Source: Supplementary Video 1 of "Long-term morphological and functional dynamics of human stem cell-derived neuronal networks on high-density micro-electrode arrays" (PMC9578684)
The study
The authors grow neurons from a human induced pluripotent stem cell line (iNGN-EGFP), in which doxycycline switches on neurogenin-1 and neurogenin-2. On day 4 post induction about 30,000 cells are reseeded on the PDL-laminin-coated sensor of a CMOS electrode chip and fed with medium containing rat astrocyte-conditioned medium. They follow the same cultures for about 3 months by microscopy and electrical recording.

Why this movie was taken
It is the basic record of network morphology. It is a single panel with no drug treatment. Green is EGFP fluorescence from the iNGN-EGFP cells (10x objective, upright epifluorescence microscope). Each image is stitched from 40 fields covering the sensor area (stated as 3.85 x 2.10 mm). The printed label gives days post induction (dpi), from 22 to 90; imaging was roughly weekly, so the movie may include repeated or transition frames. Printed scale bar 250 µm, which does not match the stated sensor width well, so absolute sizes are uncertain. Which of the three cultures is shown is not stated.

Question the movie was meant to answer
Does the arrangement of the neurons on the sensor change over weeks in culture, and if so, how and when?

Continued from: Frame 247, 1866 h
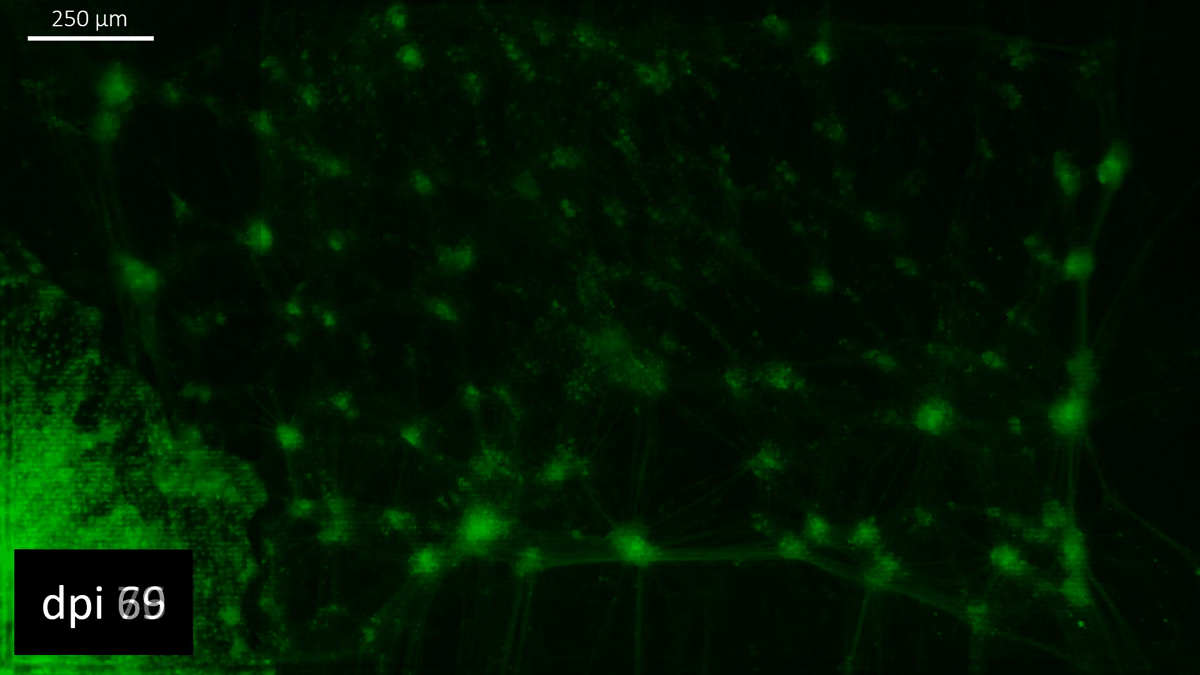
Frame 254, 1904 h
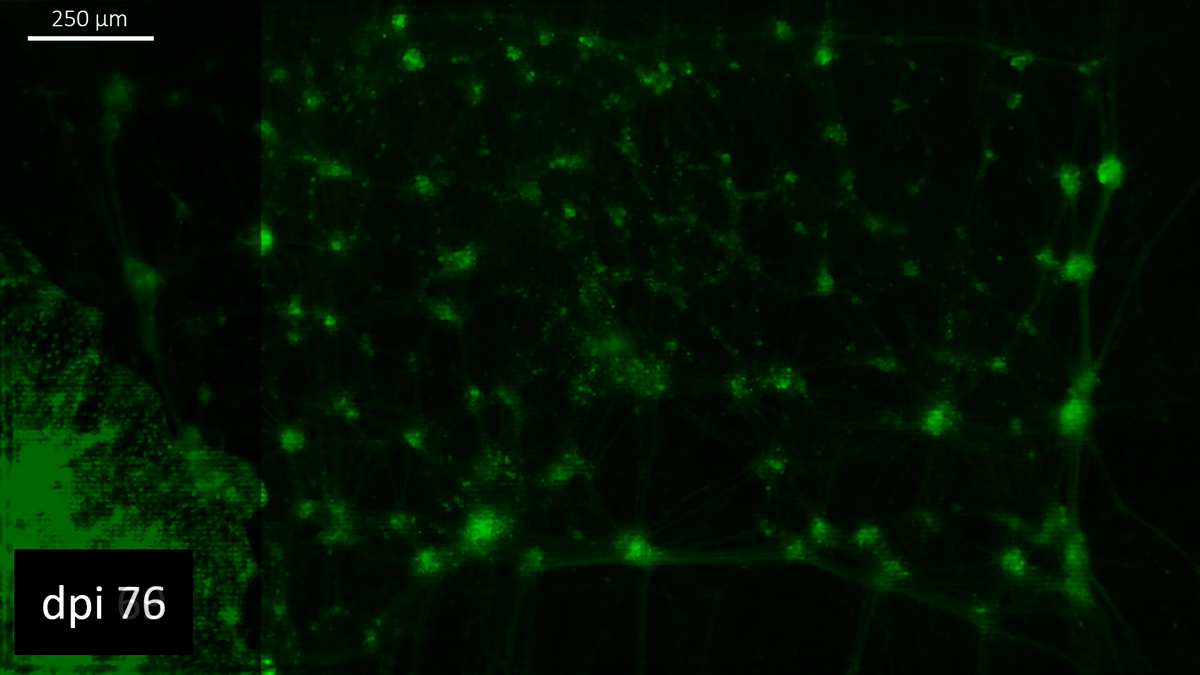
The sheet is bridging onto the network's edge, while most of the network stays mechanically settled. The blend has now nearly resolved to dpi 76, and the sheet's front lies where it was in the last note, so this confirms that advance rather than adding a new one. Its lobe lies roughly 400 µm past the dpi 69 front at the same level, about 60 µm a day. The flat, bright core in the corner and the streaks pointing out of it mark where the EGFP signal reaches that day's display ceiling, so they are not evidence for the direction of growth.

The left cable runs as one bundle into the rounded mass at the sheet's edge, probably the surviving upper clump of the lowest pair, so the cable has not lost its attachment there.

On the right cable the top clump and its neighbour have drawn closer, so local pulling continues. Elsewhere clumps, cables and fine central somata persist, sharper mainly through focus. The left strip was stitched in dimmer, so it does not show EGFP loss.

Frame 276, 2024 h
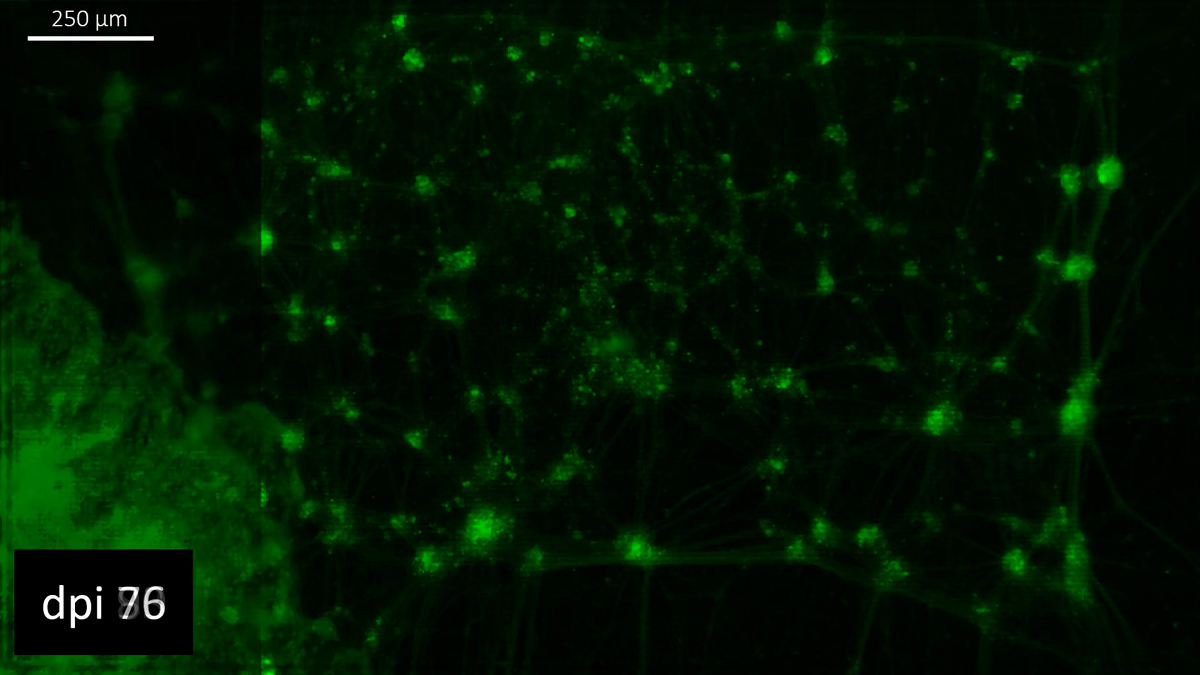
The EGFP sheet is still advancing as a thick, continuous tissue, while the network beyond it shows little movement. The culture at dpi 76 is simply held until this frame, which begins blending in later imaging, a day in the 80s among it, so the pace of the advance is unseen. The sheet's front has moved only modestly, climbing along the left edge and sending a lobed margin to the star-shaped clump that lay ahead of it. That clump may be being engulfed, but its visible outline could be the lingering dpi 76 image.

Continued gain along several fronts favours proliferation or collective migration over a drifting mat. The mottled, fold-like surface suggests cells piling up, perhaps with matrix between them. The dark gaps seen at dpi 76 have filled with diffuse signal; some of this may be dim tissue that the low contrast of that day's strip hid, so it cannot all be counted as new growth.

The left cable's middle clump appears slightly inward. Interior stability remains provisional until the blend clears.

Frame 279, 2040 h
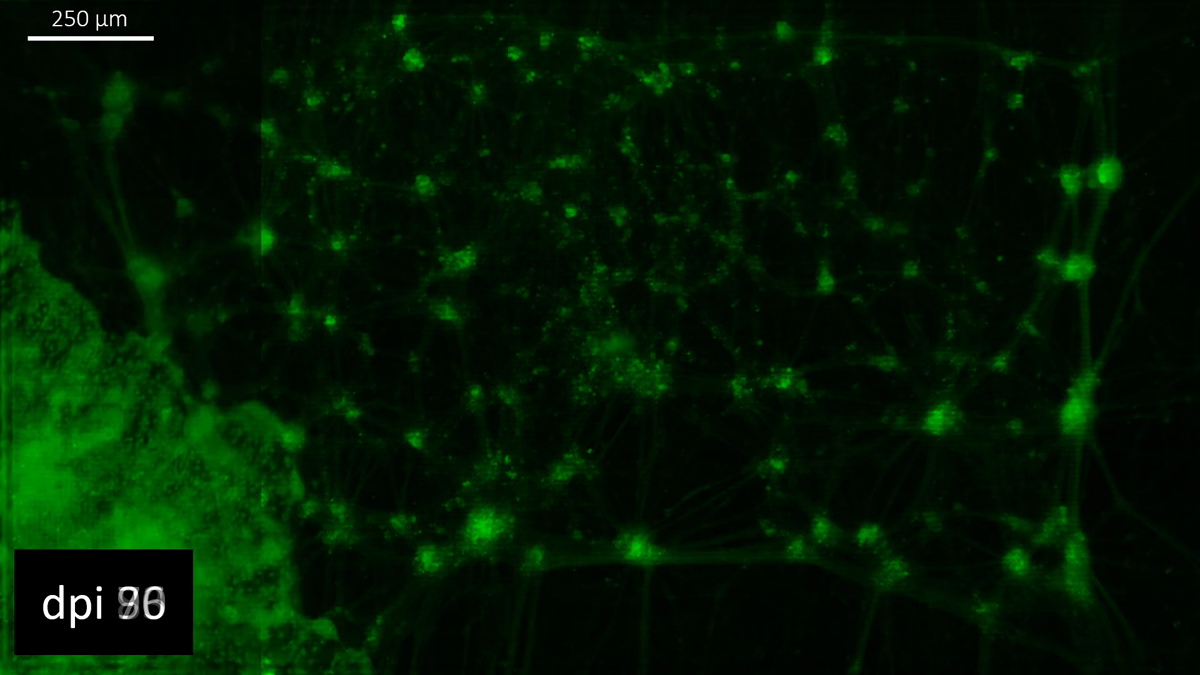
The EGFP sheet is consolidating along the front already described, and the neuronal network beyond it is still nearly static. As later imaging fades in, the sheet's margin resolves into smooth lobes, including new ones low down beside the bottom cable, so the tissue has spread there too. The star-shaped clump at its edge dims as dpi 76 fades, and the lobe reaches its position. That fits contact or engulfment, though the clump may only be dimmed by the fade or hidden in the glow.

The sheet's mottled surface now shows many small dark pits and bright grains, plausibly packed cells with gaps or matrix between them. Its overall brightening mixes the fade with stitching differences, so it cannot be read as more cells or more EGFP.

Interior clumps hold their places as the blend clears, which strengthens the case for mechanical balance; the right cable's top clump shifts only slightly inward. Three imaging days overlap here: the digits read dpi 76, 83 and 90. The main front, including the lobe beside the star-shaped clump, already belongs to dpi 83, so most of this advance took about one week, while the lobes beside the bottom cable come with dpi 90.

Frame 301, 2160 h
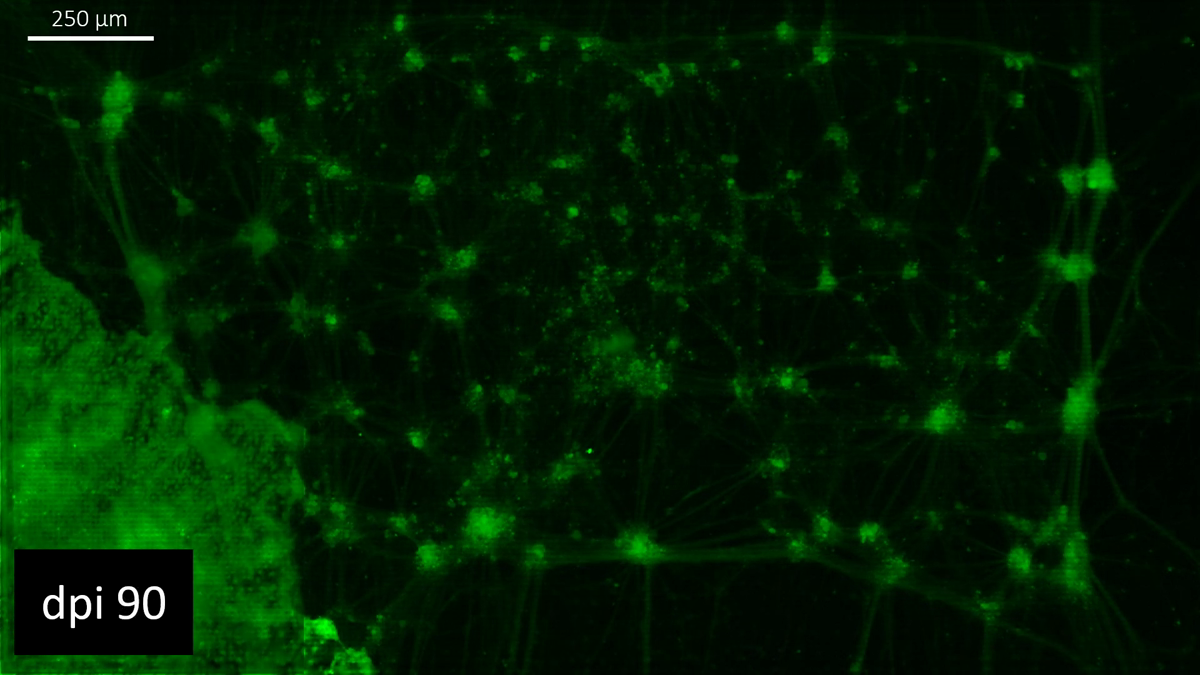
The network finishes this series near mechanical balance, with only short-range pulling left. As dpi 90 replaces the fading image, the top two clumps on the right cable end almost in contact and the pair below has also closed up; then nothing moves while dpi 90 is held. Straight bundles running outward from that cable probably anchor it against inward tension. Most interior clumps sit where they did at dpi 76, and their processes persist.

The EGFP sheet keeps the lobed front already described, so no new advance shows, and since most of that front dates from dpi 83 its spread into the network has slowed sharply. The star-shaped clump has not vanished: a dimmer rounded body still sits at exactly its place on the sheet's margin, though its halo of processes is no longer clear. The sheet has therefore reached and partly surrounded it without visibly displacing it. Rows matching the chip show through the sheet, so its fine texture cannot count cells. Its origin, proliferating or migrating, remains unproven.

Overall, scattered neurons clumped early, cables then moved inward at the rim, and the interior settled by about dpi 63.

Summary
Human neurons on a laminin-coated chip are arranged by two competing forces: adhesion to the substrate, and neuron-neuron adhesion with tension in bundled neurites. These forces are inferred; EGFP shows only where the cells are. At 528 h (dpi 22) substrate grip dominated, with somata scattered singly or in small groups. By 686 h many had gathered into clumps with emptier ground between them, probably by local recruitment plus some cell loss. From 876 to 1371 h neurite cables along the rim thickened and moved inward, fastest between dpi 36 and 42 at the sides (up to about 150 µm) and from dpi 42 to 55 at the bottom, carrying attached clumps, while some neighbouring clumps fused and interior ones mostly held position. By about 1545 h the interior had largely settled, with neurite bundles radiating from clumps; later movement was mainly clumps on the right cable closing up in pairs and the lowest left-cable clumps being carried further inward. EGFP masses had sat at the lower-left corner since dpi 28, and by 1545 h a dense sheet had emerged there. It reached almost to the left cable by 1703 h, overran its lower part by 1904 h, and by 2160 h had reached and partly surrounded a neighbouring clump, having slowed from roughly 50 µm a day.

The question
Yes, the arrangement changes, and this movie shows it clearly for one culture. Scattered somata at 528 h become clumps linked by cables at 1018 h, and the 1703 h frame shows fewer, more compact clumps with the cables displaced inward. Most interior clumps then keep their places through 1904 and 2160 h, so the main reorganisation falls between dpi 22 and about 63; the corner invaded by the sheet is the exception. How it happens is only partly answered. Inward cable movement and fusion support tension and adhesion. The authors' tracking of this culture (Supplementary Video 2) draws many cells converging on each clump, with the longest paths running inward from the rim, so gathering contributes and loss alone does not explain the clumps. Roughly weekly images still cannot separate crawling from being pulled, or exclude death of untracked cells. In co-culture on astrocytes, iNGN neurons showed no clustering over months (PMC5215418), so the cell-free substrate may matter here. Whether other cultures behave alike is not shown.

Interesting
First, the EGFP sheet gains area on several fronts (1545 to 2160 h), then slows. It could be proliferating cells that escaped induction, collective migration or a displaced mat. iNGN cells normally become postmitotic within days (PMC4299601). I am confident that it spreads, but not of its origin. Ki-67 or EdU with SOX2, OCT4 and neuronal markers, plus daily imaging, would test this.

Second, the rim cables stop short of collapse while straight bundles run outward from the bottom and right cables. These may be anchors that balance the inward pull; I am moderately confident. Laser-cutting a bundle should make the cable recoil inward. Blebbistatin would test the role of myosin, but in mouse olfactory axons it halted bundle coarsening without visibly lowering tension (PMC5478281), so recoil is the better readout.

Third, a central patch of soma-sized EGFP specks persists from 528 to 2160 h. Part of it condenses by about dpi 49 into two soft mounds, but the rest stays dispersed instead of joining one compact clump. It may hold small somata with weak mutual adhesion or strong substrate grip, or some surviving debris; I am unsure. Nuclear and viability dyes, MAP2 and N-cadherin staining, and a laminin map would separate these.

